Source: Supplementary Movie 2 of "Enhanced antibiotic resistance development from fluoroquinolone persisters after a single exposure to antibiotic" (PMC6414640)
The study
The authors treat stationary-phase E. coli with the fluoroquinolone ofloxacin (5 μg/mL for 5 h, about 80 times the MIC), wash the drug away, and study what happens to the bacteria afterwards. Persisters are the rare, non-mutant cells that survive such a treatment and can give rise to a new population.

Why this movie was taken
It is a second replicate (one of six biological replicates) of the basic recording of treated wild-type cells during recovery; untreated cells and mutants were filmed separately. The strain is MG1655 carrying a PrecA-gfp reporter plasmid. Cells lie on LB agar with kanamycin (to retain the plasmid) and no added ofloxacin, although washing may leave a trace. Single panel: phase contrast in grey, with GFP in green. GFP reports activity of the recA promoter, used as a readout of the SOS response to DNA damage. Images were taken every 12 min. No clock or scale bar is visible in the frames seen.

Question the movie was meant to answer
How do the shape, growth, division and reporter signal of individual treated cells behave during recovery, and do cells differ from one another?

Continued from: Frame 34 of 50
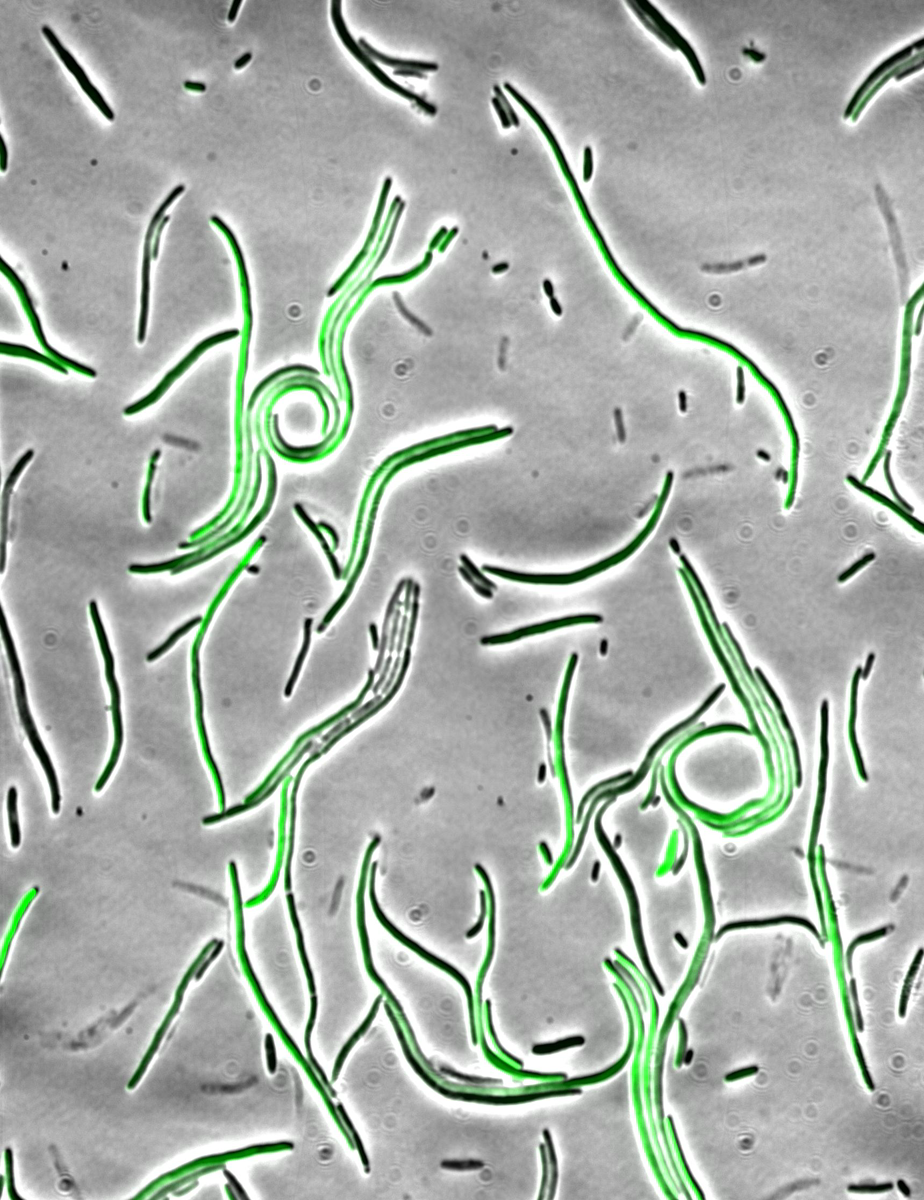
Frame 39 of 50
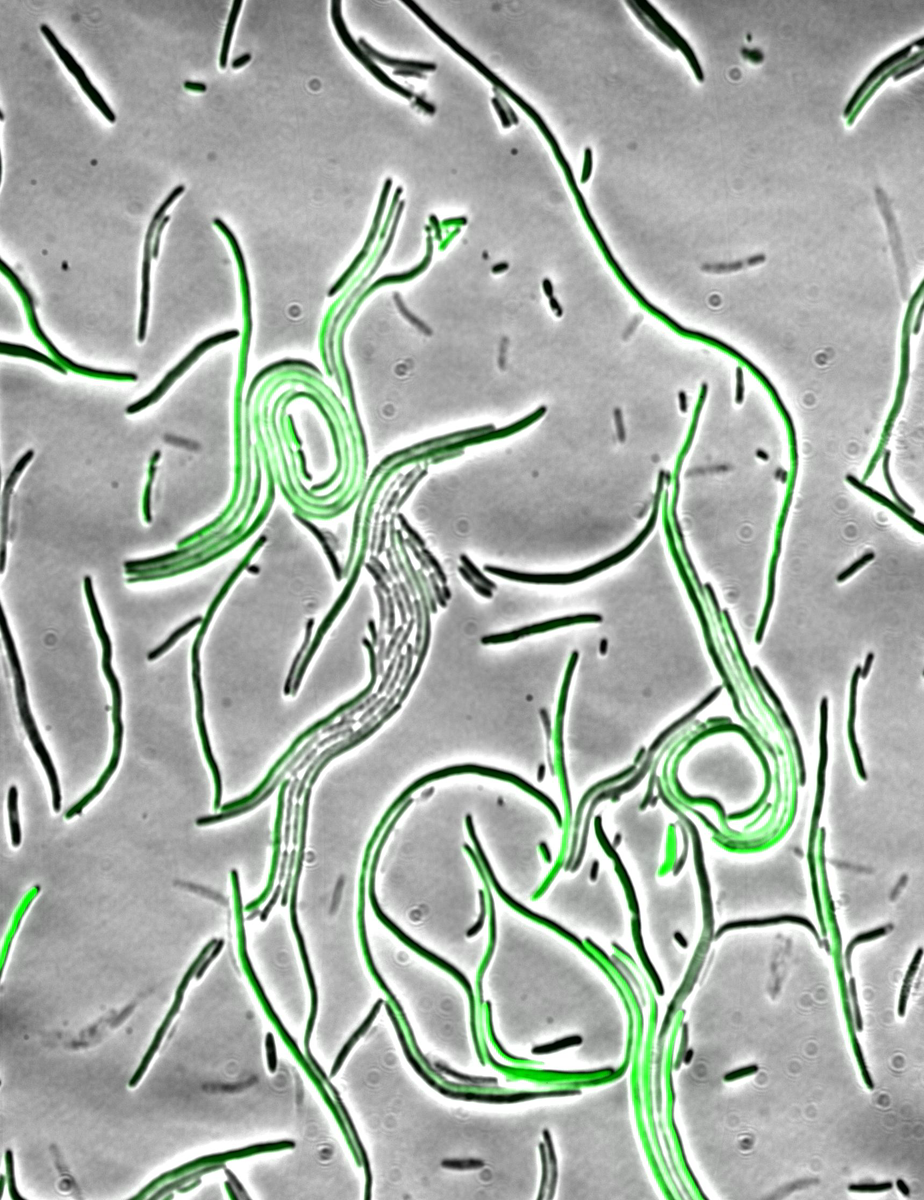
The dividing lineage is now multiplying steadily, which strengthens the case that its cells are persister progeny. Over this hour its bundle roughly triples in area, as dim, short cells add new rows, fan out at the growing tip and wedge along a neighbouring filament. Such sustained growth and septation imply that most daughters inherit working chromosomes and release FtsZ from SulA. Low PrecA-gfp fits ended SOS plus dilution. Short progeny also push backwards, filling the space between the founder's still-unsegmented rear and the bright, stalled filament beside it.

Growth alone still does not bring division. The isolated filament extends beyond the field and another sweeps into a wide arc. Pale gaps open at several points along the isolated filament at about 7.0 to 7.2 h and are gone by 7.6 h with the cell continuous again; probably its cytoplasm drew back from the wall and refilled, so such gaps alone do not prove septa. The isolated filament dims, so dilution may now exceed GFP synthesis. Bright polar pieces fan apart at one filament tip, and short pieces separate inside the coil and on the right-hand ring, probably true local divisions. Stalled filaments and short cells barely change, and new lysis is at most rare.

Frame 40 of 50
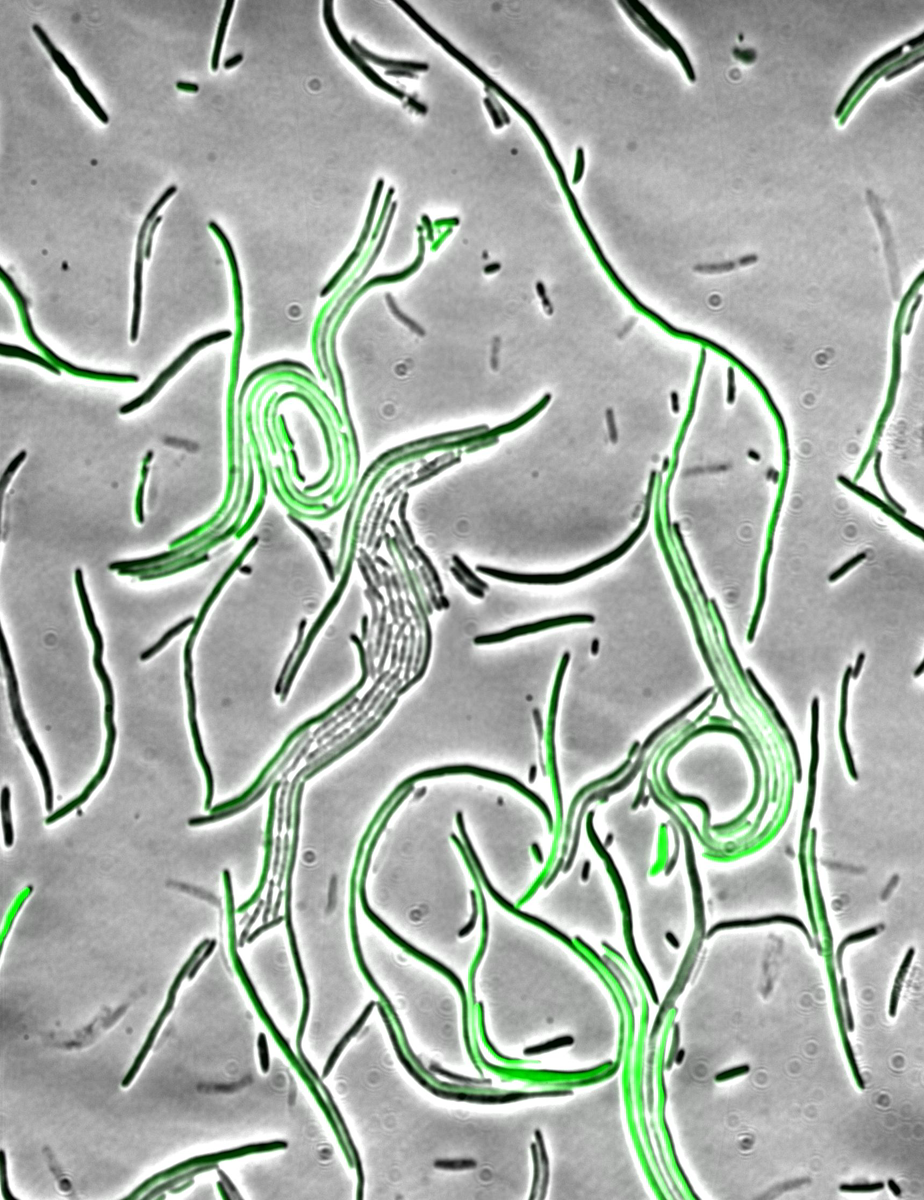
The dividing lineage keeps converting growth into new cells, while the filaments still growing mostly convert it into length. Within these 12 minutes the central bundle thickens, and its short, dim cells push farther out at the lower end, where they fan apart as separate rods. Expansion along the whole bundle suggests that many daughters are growing and dividing, not just one founder. Their PrecA-gfp stays low, consistent with SOS having ended and leftover GFP being shared out.

Several reporting filaments extend or slide outward until they touch neighbours, and the lower coil buckles further inward as a strand bows out beside it. Elongation between crowded, partly constrained cells probably generates that compression. I see no clear new septum in them, so envelope growth and division remain uncoupled.

The stalled filaments, small dark rods and brightest short pieces barely change, and no new lysis is clear. Strong GFP in non-growing cells may partly be stable protein retained without dilution, not proof of continuing SOS.

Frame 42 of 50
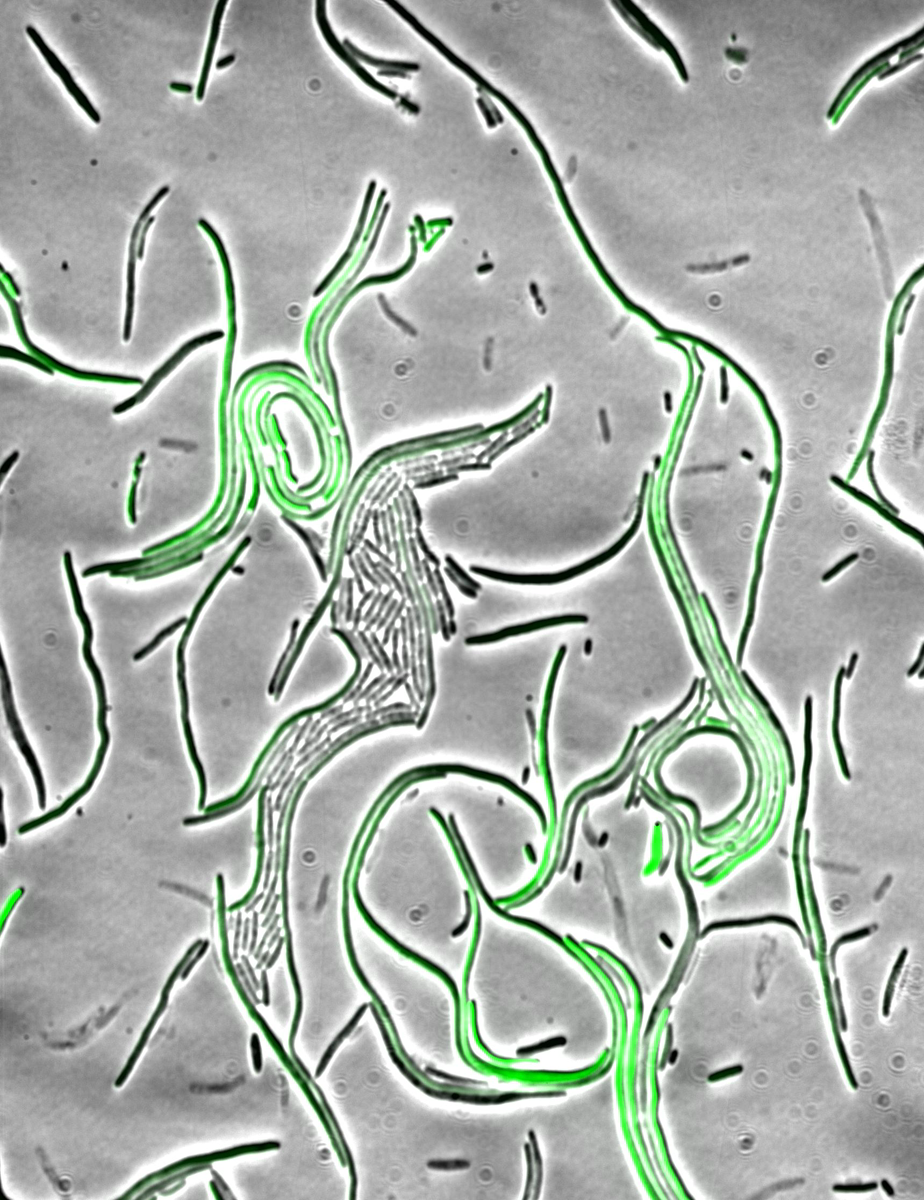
The dividing lineage is now growing fast enough to break its own alignment. Over these 24 minutes its parallel rows widen, buckle and rotate into a disordered patch with small gaps, while short, dim cells extend along the neighbouring filament to its tip and push farther out at the opposite end. This is what growth and division throughout a confined bundle would produce. It implies that many daughters have working chromosomes and active FtsZ, and their PrecA-gfp stays low.

Division also shows in other filaments. Short segments gather where strands meet at the top of the right-hand ring, and a short, bright piece appears at the left edge of the field, so a few reporting filaments are probably regaining FtsZ activity.

Death continues late. In the second 12 minutes, a long, weakly reporting filament beside the lower ring abruptly becomes a pale ghost, and a short reporting cell next to the longest filament loses both density and GFP. A short, apparently stalled cell is therefore not necessarily safe. Remaining intact for eight hours did not mean lasting recovery; unresolved DNA damage is a probable but unseen cause.

Most growing reporting filaments still mainly lengthen, and one bends where its tip meets a neighbour.

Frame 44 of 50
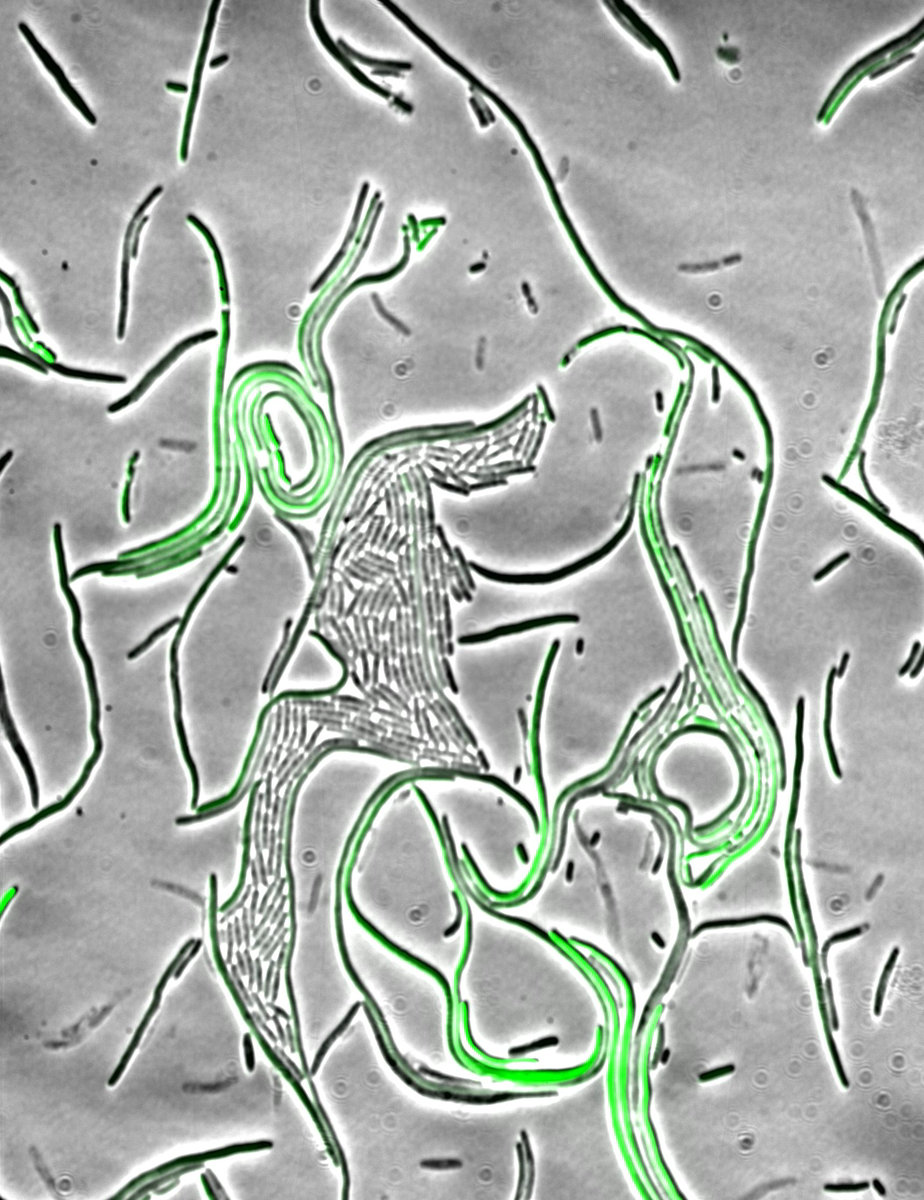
Division is spreading beyond the dominant lineage, into filaments that still carry PrecA-gfp. At the left edge, one short bright piece becomes a cluster of several short, bright cells within 24 minutes, and more short segments collect at the top of the right-hand ring. FtsZ is thus probably active again in these filaments. Because GFP is stable, their signal may be left over from SOS that is already subsiding.

At the end of this interval, pale breaks also appear together in several other filaments: the one beside the upper coil, strands of the right-hand bundle, and the filament end newly emerging from it. Their simultaneous onset resembles the gaps that opened and closed in the isolated filament earlier, so cytoplasm drawing back from the wall is at least as likely as septation.

The low-reporter lineage grows by roughly 70% in area within 24 minutes, a doubling time near half an hour, and its advancing corner reaches the arched filament below. A few rows keep faint GFP, consistent with unequal dilution among descendants.

The very bright short cell beside the lower ring, intact after 12 minutes, lyses in the next 12, losing its GFP and leaving a faint ghost. Many stalled cells remain unchanged.

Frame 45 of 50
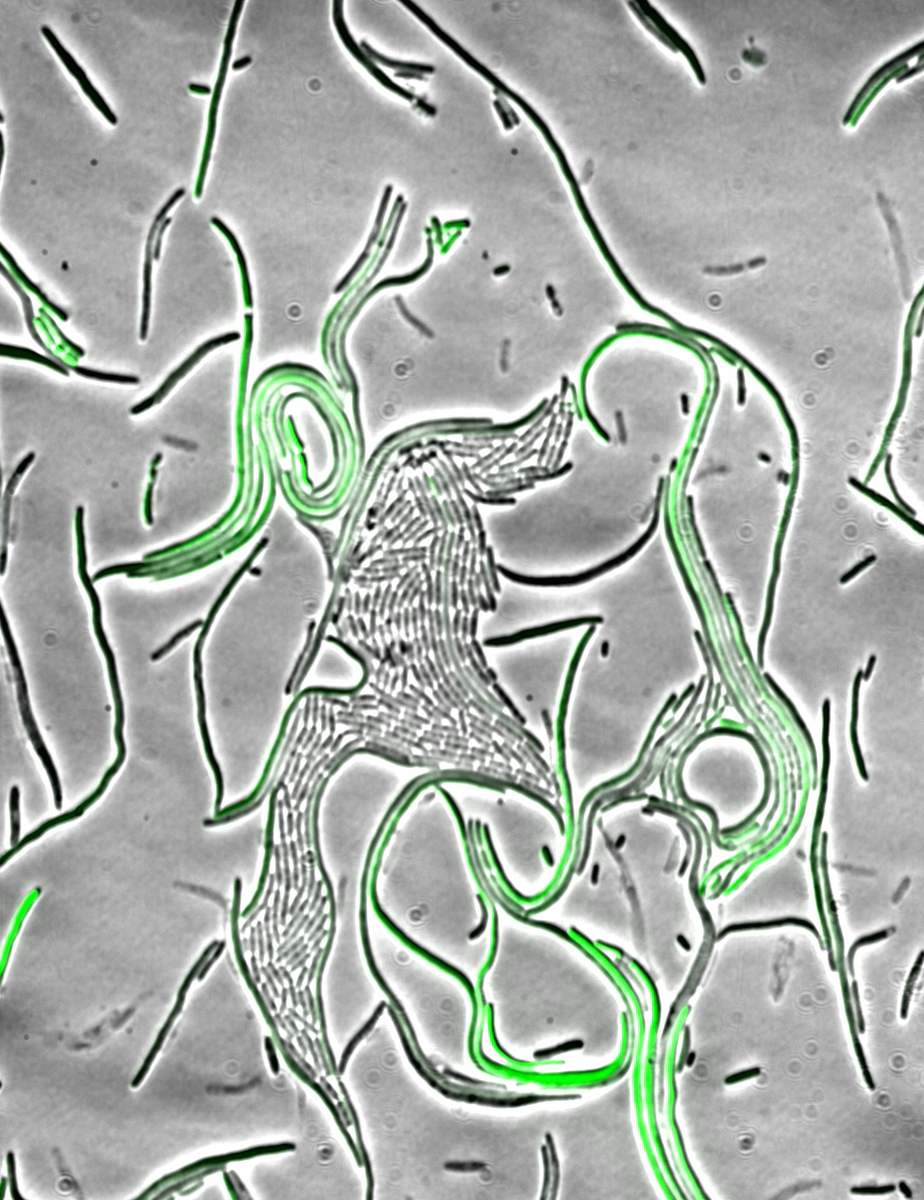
The dominant lineage keeps multiplying, and division in reporting filaments still yields only modest clusters, the clearest at the left edge, where short bright cells now lie in parallel rows. The main lineage's short, low-reporter cells widen the patch, and their advancing corner travels along the arched filament below until it nearly reaches the upright filament at its end. Older filaments now act as barriers, so cells push out along them, and growth throughout the patch probably supplies the force.

Most of the pale breaks that had appeared together in the right-hand bundle and its emerging end have closed within 12 minutes, leaving continuous strands. They were probably reversible retractions of cytoplasm, not divisions. The gap beside the upper coil persists, but by the same reasoning does not yet establish one.

One bright filament in the lower bundle, continuous before, now has a short, kinked terminal piece set off by a pale, emptied stretch. Local lysis between two septa would fit, since both sides keep their density and GFP.

The emerging filament end advances quickly and curls downward close to the lineage's tip. Its own elongation and pushing by growing cells behind it could both contribute. Stalled cells are unchanged, and I see no whole-cell lysis.

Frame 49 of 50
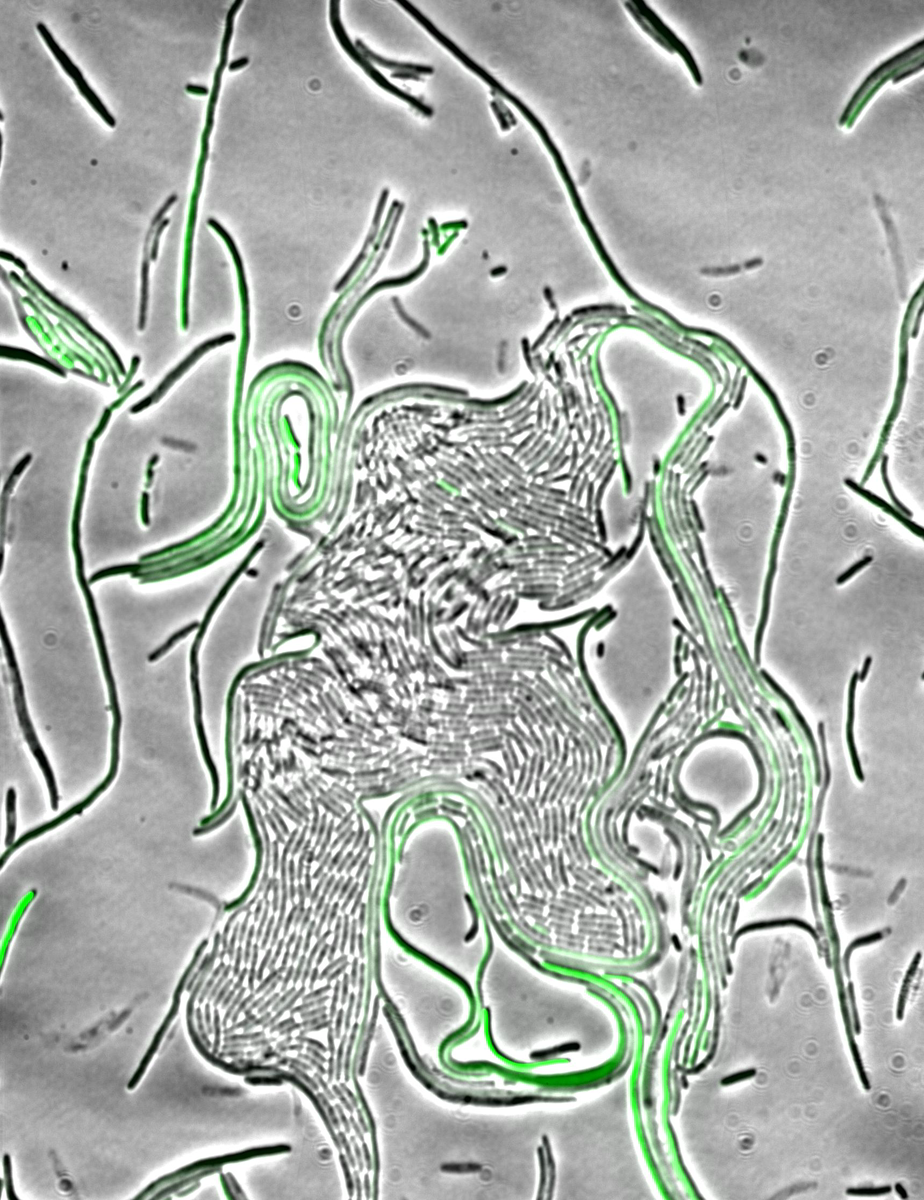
The recovered lineage is now in fast population growth, with its patch roughly doubling or more in area over these 48 minutes. Most daughters must therefore be copying and segregating chromosomes and dividing with little SOS expression. Their collective growth squeezes the arched filament below into a narrow hairpin and bows the upright one outward. In the crowded centre, the rows break into disordered, unusually dark cells, probably tilting or beginning to stack.

Two short cells inside this lineage stay brighter than their relatives, and one brightens early on. That suggests renewed SOS in occasional descendants, perhaps from replication damage, though uneven GFP inheritance may contribute.

Division is no longer exceptional. The bundle at the left edge widens into many short cells, some still bright, and the right-hand bundle advances as segmented, dimming rows. These filaments probably resumed division before diluting their GFP.

Other filaments still lengthen without clear septa, and stalled cells persist. The gap beside the upper coil narrows and closes, leaving the filament continuous, so it was probably a passing retraction of cytoplasm and not a division.

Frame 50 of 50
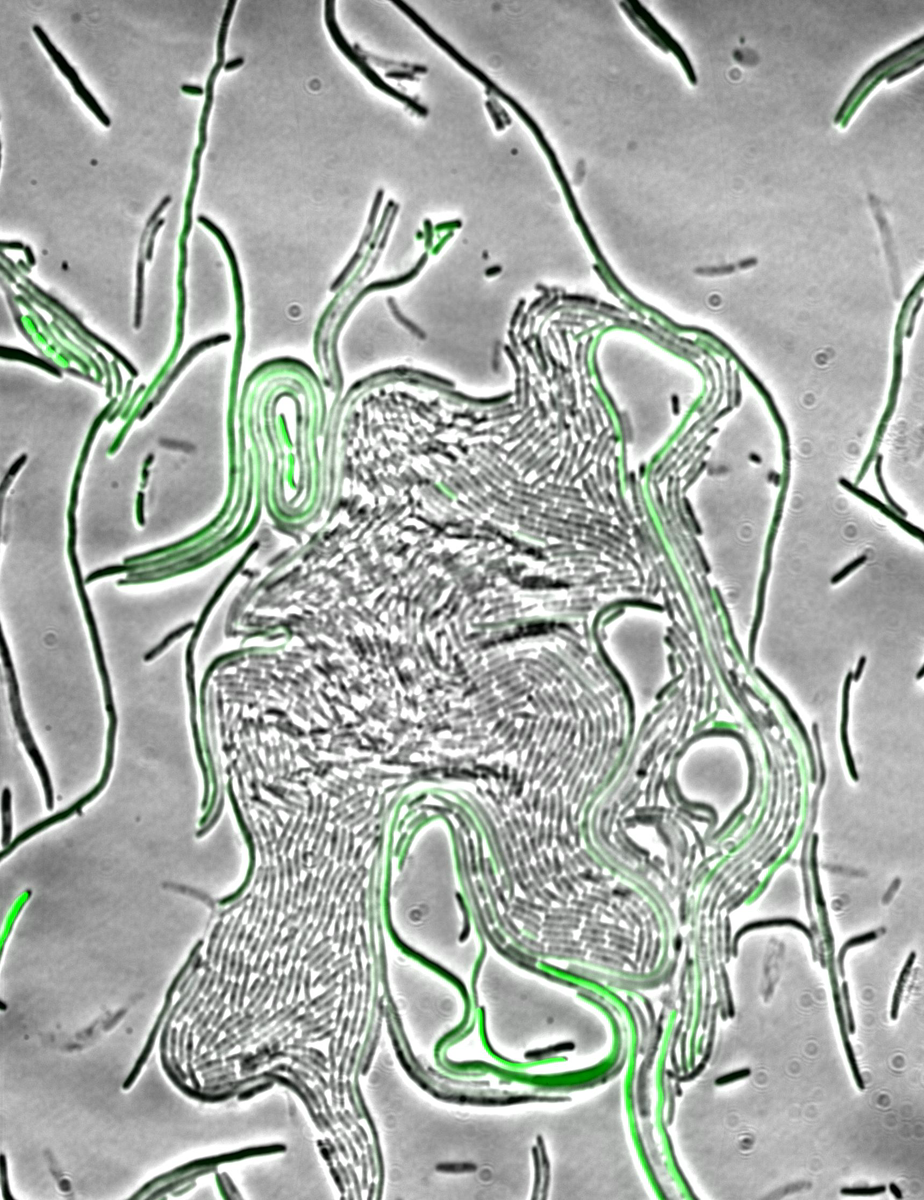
The recovered lineage keeps growing exponentially, but space within a single layer is running out. Its upper and lower lobes meet and close most of the cleft between them, and the upper lobe reaches the right-hand bundle, so separate lineages now press on each other. New dark streaks appear along these seams and in the crowded interior, probably where compressed cells tilt or ride over one another to begin a second layer.

Most descendants keep low PrecA-gfp. The brighter of the two reporting cells lengthens little while its neighbours rearrange, which fits renewed SOS slowing its division, though 12 minutes is too short to be sure.

Near the upper coil, a long reporting filament advances rapidly and bends along an older cell, still without clear septa. Stalled cells are unchanged and no lysis is clear. After nearly ten hours, treated cells have thus lysed, stalled, filamented or divided, and neither early growth nor SOS signal alone marked which would found a population.

